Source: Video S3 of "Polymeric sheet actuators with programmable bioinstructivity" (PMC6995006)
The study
The authors grow human adipose-derived stem cells (hADSCs) on polymer sheets programmed to change shape reversibly when the temperature is cycled between 37 and 10 °C. They test how thermal and mechanical stimuli, alone or together, affect the cells.

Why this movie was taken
It is part of the basic description of cells on the programmed sheet (p-SMPA), which is meant to deliver both stimuli; the label ΔT+ Δε+ means temperature change and sheet deformation are both present. A companion movie uses a non-programmed sheet. The cells are in growth medium and stained with CFSE (green), a general dye used here to show cell shape; it is not a calcium reporter. Single panel, inverted fluorescence microscope, one image every 10 s for 30 min. The temperature phase is printed at top left ("Cooling" in the first frame, "37 °C" in the last); no clock is printed. The paper gives 8 min for each cooling or heating ramp, but the legend does not state the ramp times for this movie. Scale bar 50 µm.

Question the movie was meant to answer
Do the shape, dimensions or position of the cells change during a temperature cycle on the programmed sheet, and if so, when and in which direction?

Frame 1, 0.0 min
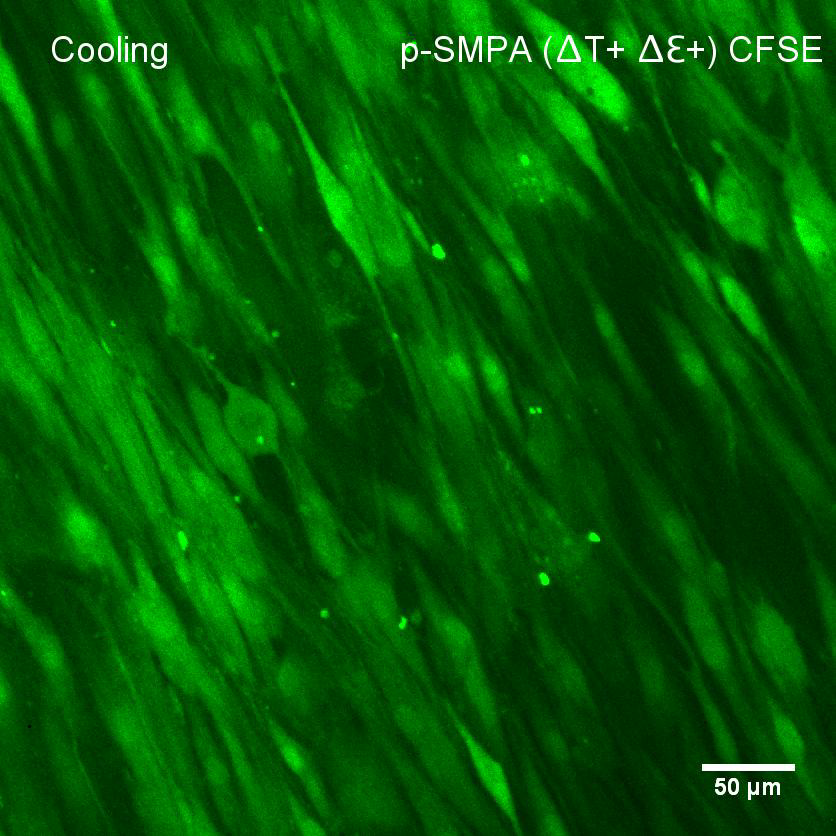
These human adipose-derived stem cells are adherent mesenchymal cells. Integrin adhesions couple their actomyosin stress fibres to the substrate, so shape normally reflects a balance between internal tension, adhesion and neighbours. CFSE becomes covalently bound to intracellular proteins, so it fills the cell and outlines the body and processes; brightness here reflects dye load, cell thickness and focus rather than signalling.

The experiment sets two inputs against that balance. Cooling toward 10 °C should slow motor proteins, cytoskeletal turnover and membrane dynamics. The sheet also deforms: actuators of this kind typically lengthen on cooling, as polymer segments crystallise, and shorten on warming. Well-attached cells should be carried and strained with it, whereas active contraction would probably be slower and differ from cell to cell.

At the start of cooling, the cells form a dense, overlapping layer of spindles, many over 100 µm long and sharing one oblique axis. Such alignment could come from crowding or from the sheet's programmed direction; one frame cannot separate them. Long, tapered processes suggest the cells are well spread and attached. One cell has a broader body, about 30 µm across, with thin processes and a dimmer centre, probably its nucleus. It and the gap beside it make useful landmarks for strain or retraction.

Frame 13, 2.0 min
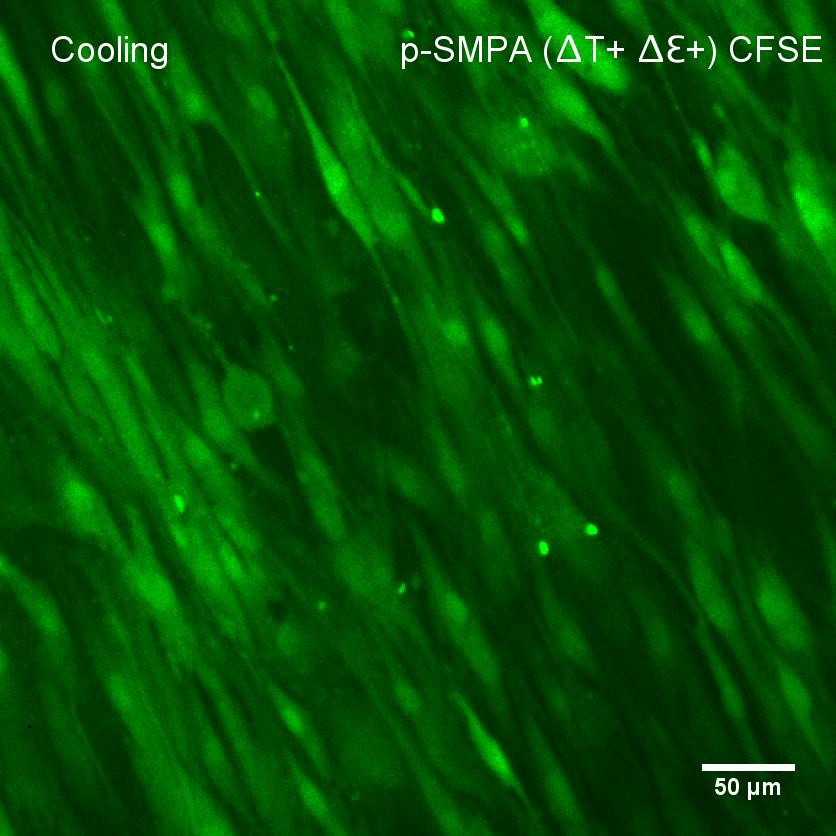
The sheet is probably starting to deform and carrying the attached cell layer with it. For about the first 40 s the cells hardly move; then they accelerate together, and by 2 min most have shifted roughly 17–22 µm in one shared direction, about 30° off the spindle axis. Crawling or contraction would give each cell its own speed and direction, and mesenchymal cells typically migrate tens of micrometres per hour, so the motion is passive. Transport alone does not show that programming is at work: in the companion movie, cells on the non-programmed sheet shift about 14 µm in the same time, so thermal movement of sheet or holder could contribute.

The spindles keep their length, alignment and neighbours. Landmarks have begun to separate by about 1% across the cells and to close by about half a percent along them, so strain within this field is small so far, and no process visibly detaches. Bright specks lag behind, so they are probably loose particles rather than cell parts. The broad cell looks slightly rounder, but fine granules blur at the same time, so the layer has probably left focus; rounding is unproven.

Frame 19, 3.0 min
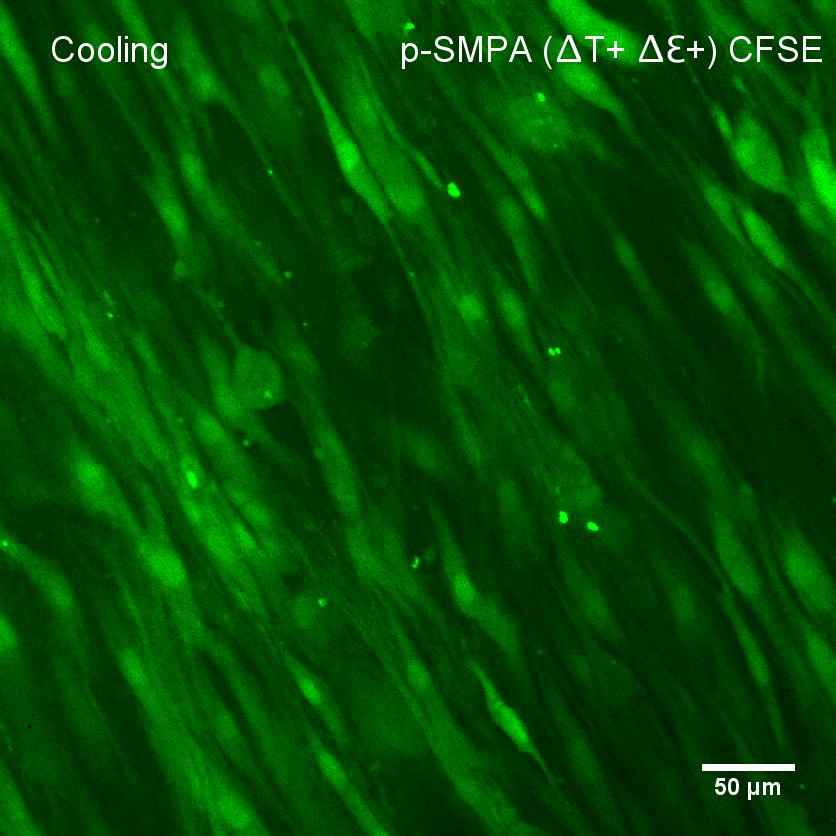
The attached layer is still being carried by the deforming sheet, and the movement is no longer quite uniform. Over this minute the cells move steadily rather than in jerks, by about 11–15 µm on one side of the field and roughly 20–23 µm on the other. Their path has swung from about 30° to about 60° off the spindle axis. Fixed landmarks have separated by nearly 2% across the cells, with about 1% shortening along them. This fits a small sheet strain passing to the cells, although tilt or height change of the sheet could mimic it.

Loose specks shift only about 2 µm while the cells pass. If they lie on the chamber floor, stage drift is a weaker explanation.

The cells keep their neighbours, tapered processes and alignment, as expected if their adhesions are holding. The broad cell is now teardrop-shaped with a distinct process, so its earlier apparent rounding was probably defocus, not detachment.

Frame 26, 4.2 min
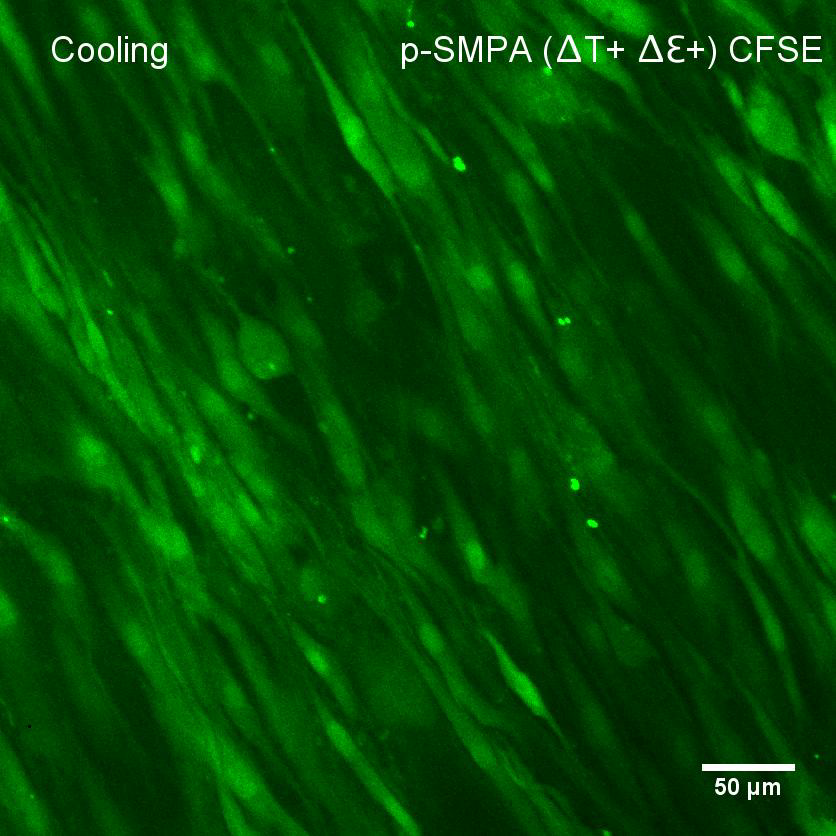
The cell layer is still being towed by its substrate, but the tow is losing speed: the cells cover about 11–15 µm on one side of the field and 17–21 µm on the other, and their rate roughly halves, from nearly 19 to about 9 µm/min. The sheet's shape change is probably slowing, although cooling is still on. Several loose specks, spread across the field, shift only about 2 µm, so stage drift can account for little of the cells' movement if the specks rest on the chamber floor.

The cells' paths fan out, from about 25° to 55° off the spindle axis, with a slight rotation of the layer. Landmarks separate by about another 1.5% across the cells and close by a little under 1% along them, continuing the earlier trend, though sheet tilt could still mimic this. Neighbours, processes and the broad cell's teardrop outline persist, so the adhesions appear to hold. Some fibre-like processes look crisper, probably from focus rather than new tension.

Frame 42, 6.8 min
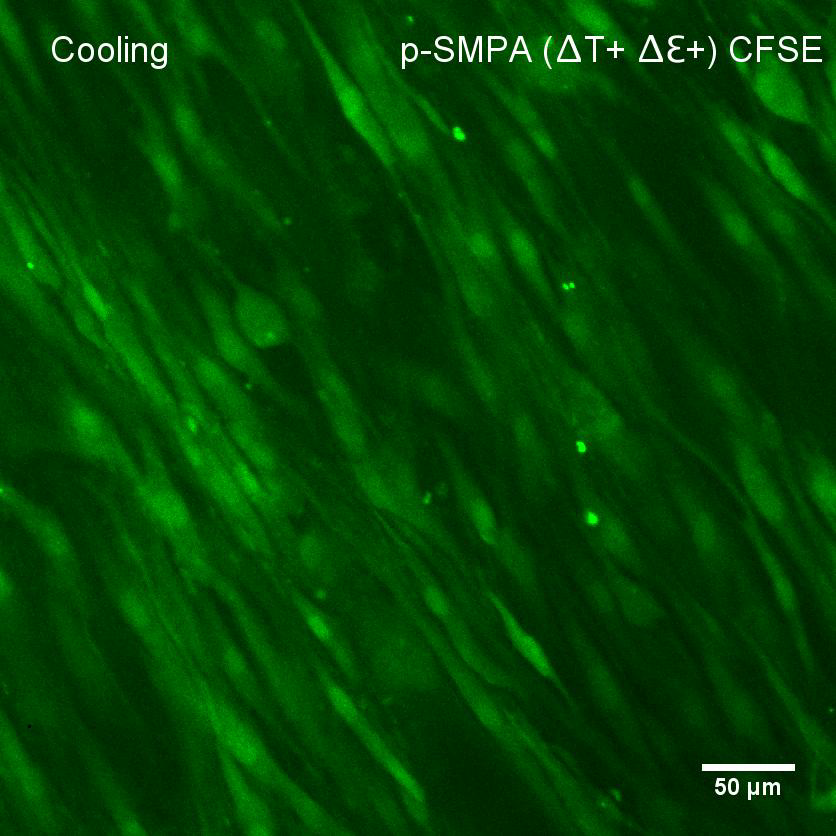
The attached layer is still being carried by its substrate, now at about 8 µm/min, slower than before, but the direction of travel turns. Until about 5.5 min the central cells move nearly along their own long axis. Their sideways motion, about 5 µm, then reverses, and they finish the interval moving at a steep angle to that axis. Neighbours turn together while a few loose specks stay almost still, so the turn is passive and not steering by individual cells or stage drift. Simple lengthening of the sheet along one axis would not give a curved path; the sheet is probably also bending or swinging as it cools.

Net travel is about 15 µm on one side of the field and 20–22 µm on the other. Landmarks separate by roughly another 2% across the cells, with 1% or less shortening along them, though tilt could still mimic this. Spindles, neighbours and the teardrop-shaped cell persist, so there is no sign of retraction or detachment.

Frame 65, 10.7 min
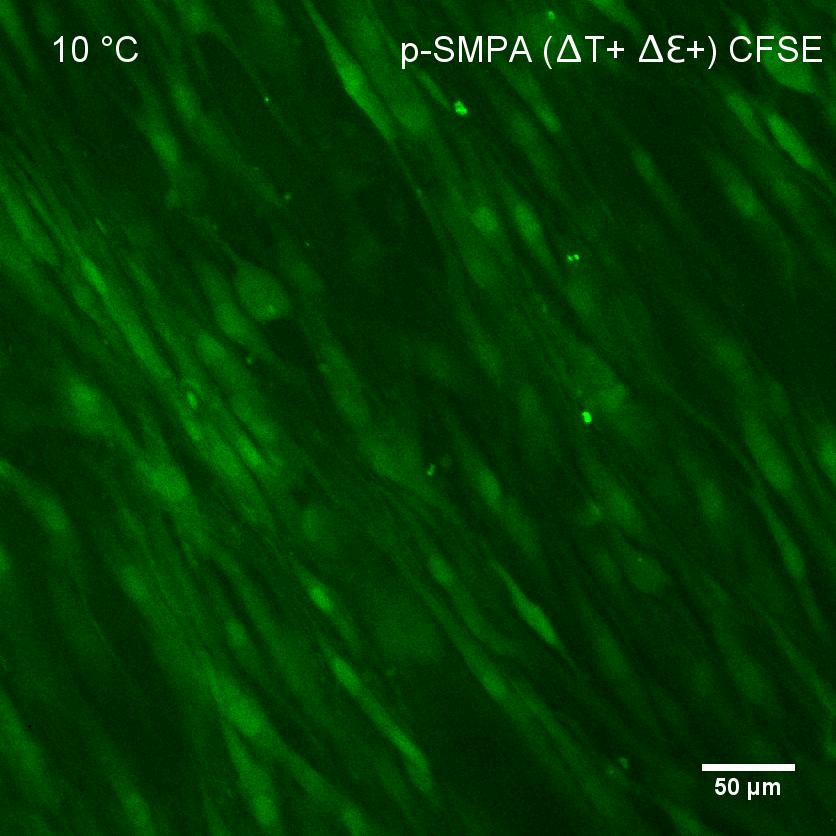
The cells are still riding on a substrate that has nearly, but not completely, settled. The set point reaches 10 °C between about 7.5 and 8.2 min, yet the layer keeps moving as one, slowing from about 4–5 µm/min to roughly 2–3 µm/min. That tail probably means the sheet lags the controller thermally, or that its polymer is still crystallising and creeping.

Net travel is about 12 µm on one side of the field and 16–17 µm on the other, at roughly 30–40° to the spindle axis with no further turn. Landmarks separate by about another 1% across the cells and close by about 1% along them. Several stationary loose specks fade, probably out of focus, so the sheet-versus-stage comparison is weaker now and a height change could contribute to the apparent strain.

The teardrop cell and slender spindles keep their outlines and neighbours. Reaching 10 °C has not caused visible rounding or retraction; the slight overall dimming could be bleaching or focus.

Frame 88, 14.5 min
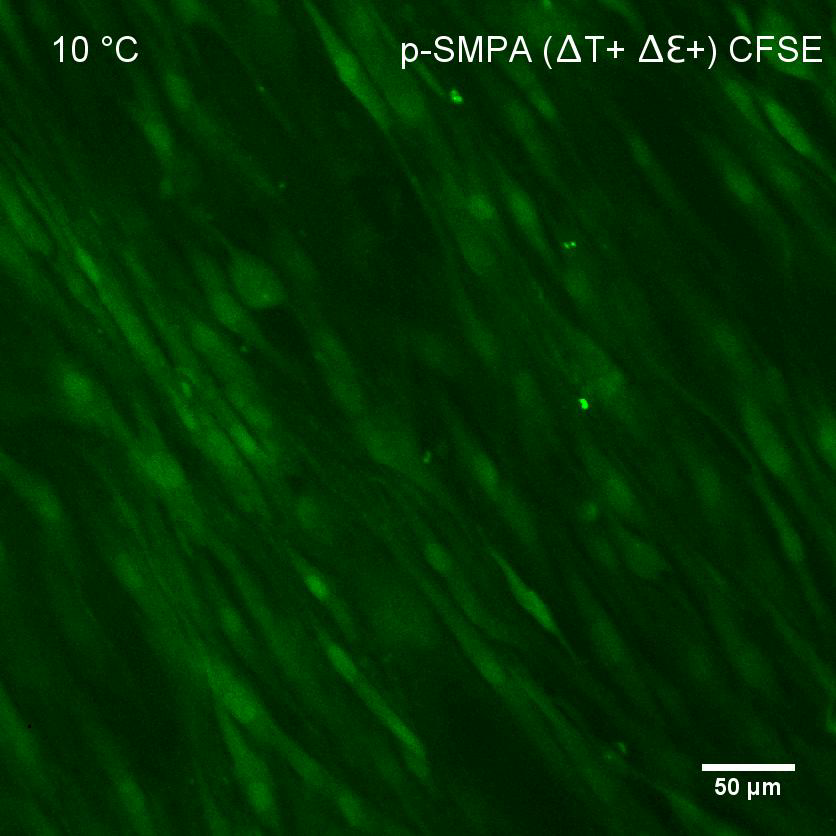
The cells are being carried ever more slowly while the sheet settles at 10 °C. The layer travels only about 6–9 µm, and its speed falls from roughly 2 to near 1 µm/min, with no abrupt step. With the set point constant, this decaying tail fits polymer relaxation or thermal lag better than a new cellular response. Bright specks that ride with the cells are probably stuck to them or the sheet, so they cannot exclude stage drift.

Travel now lies mostly along the spindles, but one side of the field moves more sideways, opening spacings across the cells by about half a percent. Tilt or height change could still produce this.

In vertebrate cells generally, low temperature disassembles most microtubules, apart from a cold-stable fraction (PMC3280300), and slows myosin. Here, several minutes at 10 °C bring no visible rounding or process retraction; the teardrop cell keeps its outline. Existing adhesions, actin and intermediate filaments probably hold that shape. The further dimming is probably bleaching or defocus.

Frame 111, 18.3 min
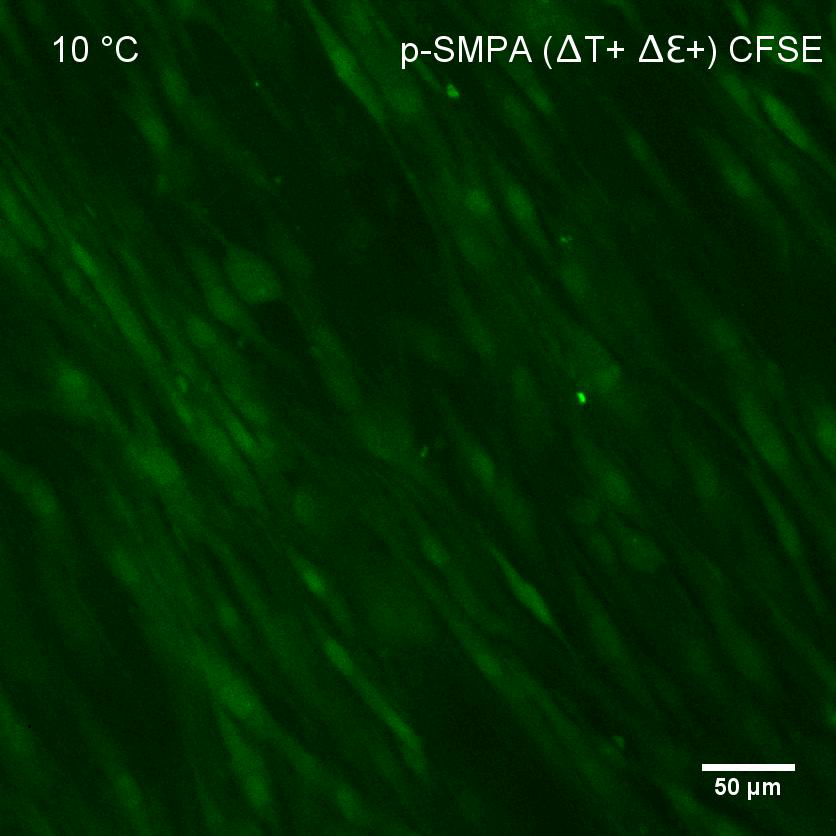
The cells have almost stopped moving, which suggests the sheet is close to its resting shape at 10 °C. Over nearly 4 min the layer creeps only about 2.5–3.5 µm, roughly 0.7–0.9 µm/min, still along or close to the spindle axis. Cells on both sides of the field now move by similar amounts, and landmark spacings change too little to measure. The stretch across the cells has therefore levelled off, and it has not relaxed. Motion this slow could also include some stage drift.

After about 10 min at 10 °C, the teardrop cell, the gap beside it and the tapered spindles keep their outlines and neighbours. If cold or strain had broken adhesions, retraction or gap widening would be expected; neither appears. Slowed actomyosin could also hide a response that needs active contraction, so rewarming is the more informative test.

The cells dim broadly with some flicker and softening, more consistent with bleaching and focus than with dye loss from particular cells.

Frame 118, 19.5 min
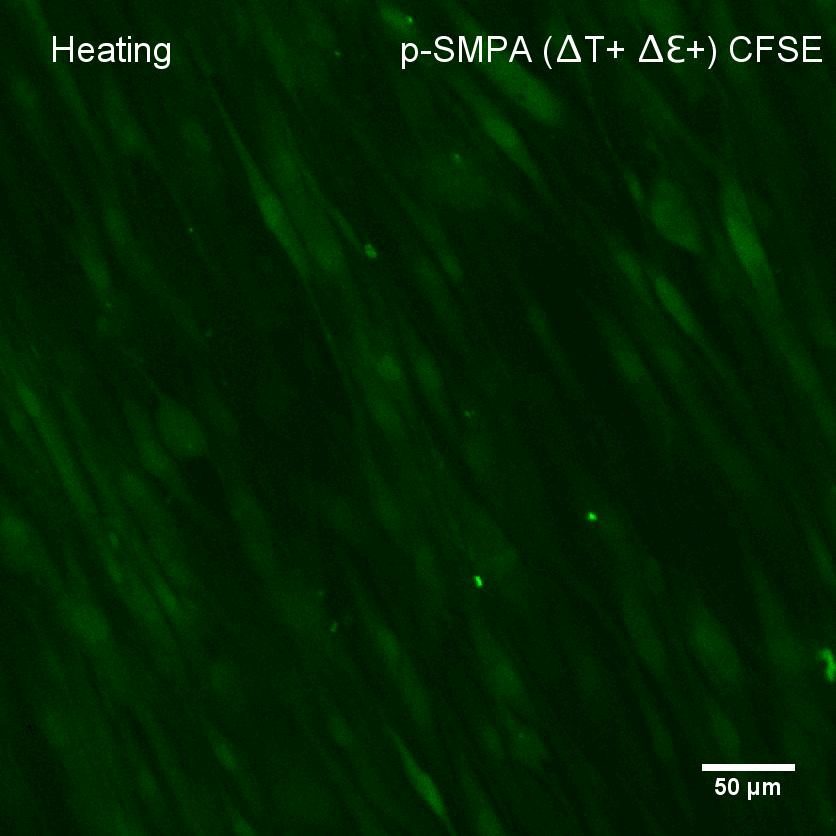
The warming sheet springs back and sweeps the whole cell layer with it. It first twitches sideways by about 7 µm at 18.5 min and back by 18.7 min, while a loose speck stays put. The cells then travel roughly 80–95 µm on one side of the field and 115–130 µm on the other, peaking at 30–40 µm in 10 s and clearly slowing by 19.5 min. The speck shifts only about 3 µm as the cells pass, which argues against stage drift, and no crawling or contraction moves cells this fast.

The sweep starts before the label turns to heating at 19.0 min; the non-programmed sheets also move before theirs, so real warming probably precedes the label.

Landmarks close by about 6% across the cells and open by about 3% along them, with about 3° of rotation, reversing the trend during cooling. In related networks, melting crystals make the polymer contract (PMC6415158), which would explain this; tilt or height change could contribute, since focus also shifts.

The teardrop cell, its gap and the tapered spindles survive, so adhesions appear to hold under this rapid reversal.

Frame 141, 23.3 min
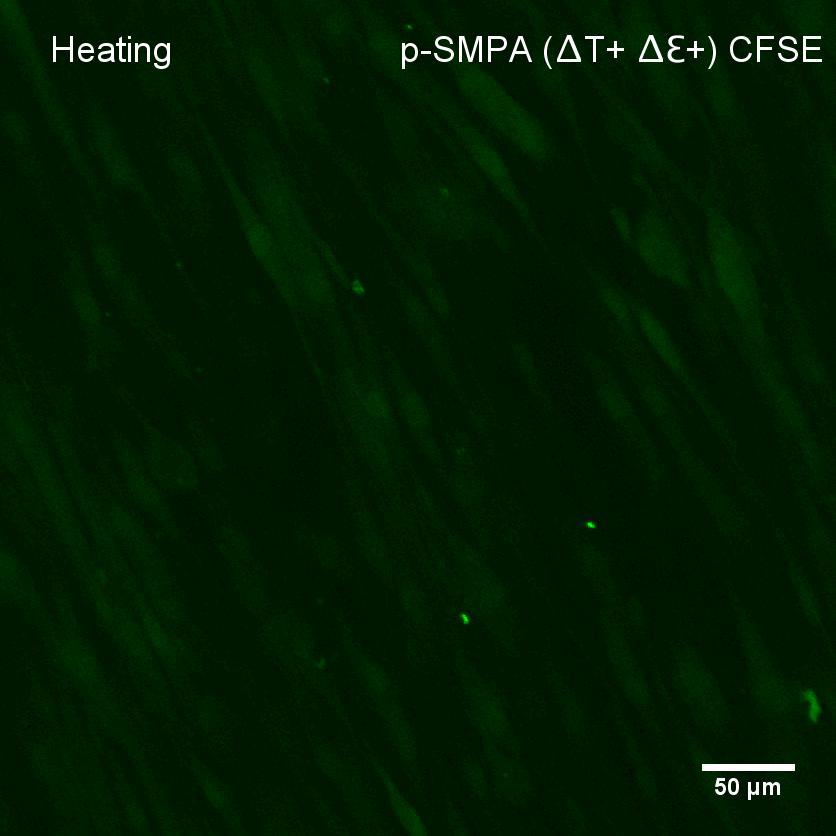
The sheet is completing its heat-driven shape change, and the attached cells ride the decaying tail. They move together by roughly 18–22 µm, about half of it by 20.2 min, and slow from nearly 30 µm/min in the first 10 s to about 1 µm/min while the label still reads heating. Most of the shape recovery therefore came early. In the companion movie, the bare non-programmed sheet also returns most of the way by about 21 min, so the chamber probably warmed quickly rather than evenly; crystalline segments melting over a narrow range could sharpen the response. The path lies about 50° off the spindle axis. A loose speck shifts about 4 µm the same way, so drift or its own movement may account for a minority of the travel.

Landmark spacings change by only about half a percent, so the large strain reversal is essentially over. Rewarming should revive myosin and microtubule dynamics, yet the clearest spindles keep their length, taper and neighbours, with no visible contraction. The teardrop cell is faint, but its body, tapered process and the gap beside it are still there. Dimming affects the whole layer, so bleaching or defocus is more likely than dye loss.

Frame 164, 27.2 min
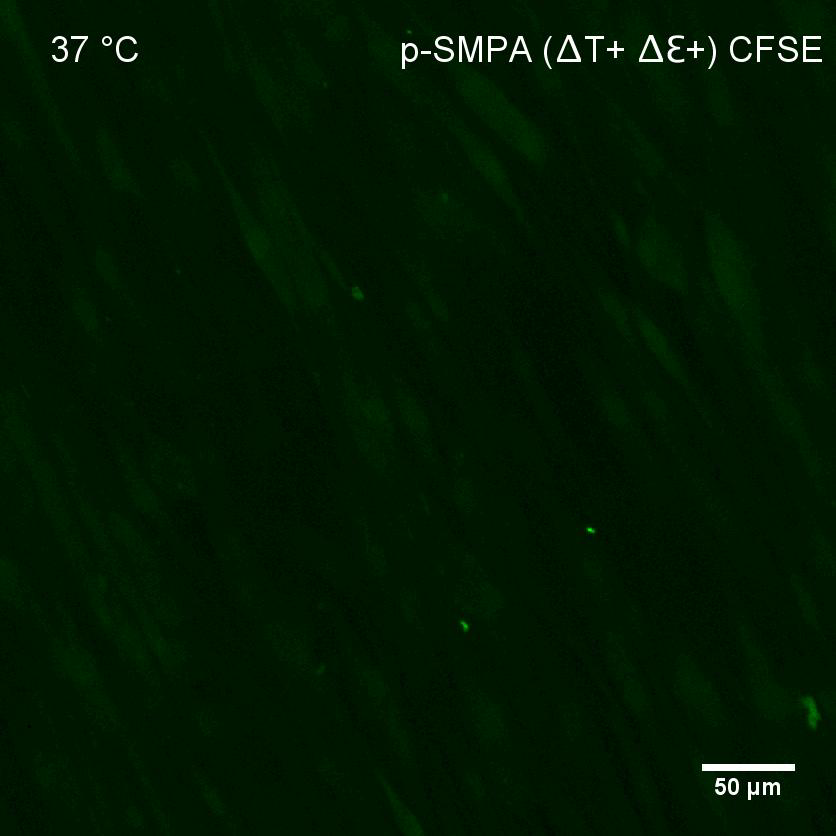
The sheet has essentially finished its warm-phase shape change, and the cells are nearly at rest. Over about 4 min the clearest cells shift about 3 µm together, with no visible step when the label reaches 37 °C at 27.0 min. A loose bright speck moves almost as far in the same direction, so drift of the stage or chamber can explain nearly all of it, and little sheet creep remains.

The labelled heating phase lasted 8 min, but the sheet stopped changing shape well before 37 °C was shown. The non-programmed sheets likewise make most of their return within the first two to three minutes of heating. The label therefore probably follows the controller's schedule rather than the sheet, and fast early warming remains the simplest explanation of the sweep; release of a bent or stuck sheet could have added to it.

Actomyosin should be regaining activity, but spindle lengths, tapers and neighbour spacings do not measurably change. Any active response is either small or slower than these few minutes. Continued dimming affects all cells, probably from bleaching or defocus, and fine processes can no longer be judged.

